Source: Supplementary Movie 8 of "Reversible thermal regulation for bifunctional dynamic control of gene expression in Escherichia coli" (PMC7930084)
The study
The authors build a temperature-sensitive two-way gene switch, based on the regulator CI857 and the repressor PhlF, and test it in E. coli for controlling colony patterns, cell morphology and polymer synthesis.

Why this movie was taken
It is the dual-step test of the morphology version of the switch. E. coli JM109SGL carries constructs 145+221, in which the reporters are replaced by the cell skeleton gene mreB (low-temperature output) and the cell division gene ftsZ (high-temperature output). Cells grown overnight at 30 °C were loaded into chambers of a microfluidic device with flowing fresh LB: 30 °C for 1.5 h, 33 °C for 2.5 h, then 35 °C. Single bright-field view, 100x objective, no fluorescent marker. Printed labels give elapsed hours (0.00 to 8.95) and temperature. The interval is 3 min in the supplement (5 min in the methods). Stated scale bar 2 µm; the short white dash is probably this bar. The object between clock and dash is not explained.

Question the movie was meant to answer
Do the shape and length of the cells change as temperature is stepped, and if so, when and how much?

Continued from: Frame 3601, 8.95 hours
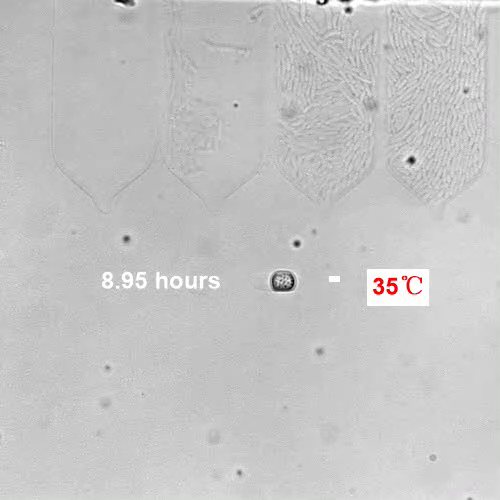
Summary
CI857, a heat-labile repressor, and PhlF should shift these *E. coli* from extra MreB, which guides side-wall growth, toward extra FtsZ, which builds the division ring. That wiring is inferred; the movie shows only growth and form. At 30 °C a single founder divided by 0.60 hours into two ovoid daughters, which doubled every 35–50 minutes and made four cells by 1.35–1.40 hours, as the 33 °C label came on. At 33 °C the microcolony doubled roughly every 35–45 minutes, with ovoid cells becoming rods about 1.5–2.5 µm long by 2.25 hours and slightly longer by 2.95. At 35 °C growth continued; the first chamber filled by about 5.65 hours and its neighbour to near its mouth by about 7.60 hours, with rods aligning as they pushed one another. Most rods stayed narrow, about 2.5–4.5 µm, and kept dividing.

The object beside the clock is not a cell: it only shrinks, from about 7.8 to 4.5 µm, and objects of other shapes sit there in companion movies, so it is probably a chip mark holding gas or fluid.

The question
Partly answered. Shape changes from compact ovoid (0.60 hours) to short rods (2.25 hours), beginning at 30 °C. Typical traced rod length then rises by about a sixth between 2.60 and 2.95 hours, and stays flat in the first chamber through 8.75 hours, with no jump after the 35 °C step. Neither rounding nor widespread filaments appear; a few cells in the less crowded chambers reach 8–10 µm before dividing. The direction agrees with the study's other movies of this strain, which show round cells at 30 °C, rods at 33 °C and filaments at 35 °C, but the filament stage is not reached after nearly 5 hours. In the companion movies that went straight to 35 °C, many cells were filaments by about 5.4 hours, some longer than the chamber is wide. The cause cannot be assigned: recovery from stationary phase would also lengthen cells, and no strain without the switch is shown. Recovery may not be the whole story, because in those companions cells grown overnight at 33 °C already started as rods while most grown overnight at 30 °C started compact. Absolute lengths depend on the drawn bar, which is about a third longer here than in companions with the same chamber spacing, so true lengths could be up to 1.4 times larger.

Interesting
First, stepwise warming gave no filament population where a direct move to 35 °C did. Gradual change may let cells adjust FtsZ and MreB levels, or the circuit may have drifted or switched only in part in this colony. Confidence is low, with one movie each; repeats with labelled FtsZ and MreB would test it.

Second, some isolated cells divide late. A wall cell in the sparse chamber grew from about 6 µm at 7.10 hours to 10.5 µm at 7.50 before a notch appeared by 7.75, and the curved cell reached 8.5–9 µm at 5.70 hours, both doubling in about 25 minutes. These may be the first signs of an FtsZ effect, or simply fast growth with good nutrient access. I am moderately confident of the lengths; membrane dye would reveal hidden septa. The 15 µm angular figure at 8.50 hours, by contrast, was several touching cells.

Third, rods form aligned patches that turn toward the chamber mouth (6.55, 8.95 hours). Growth pressure and confinement probably orient them; in other work *E. coli* in a slit align with the walls through local ordering driven by division and elongated shape [PMC5493932]. I am fairly confident. Tracking orientation in wider chambers, or with growth halted, would separate growth from flow.

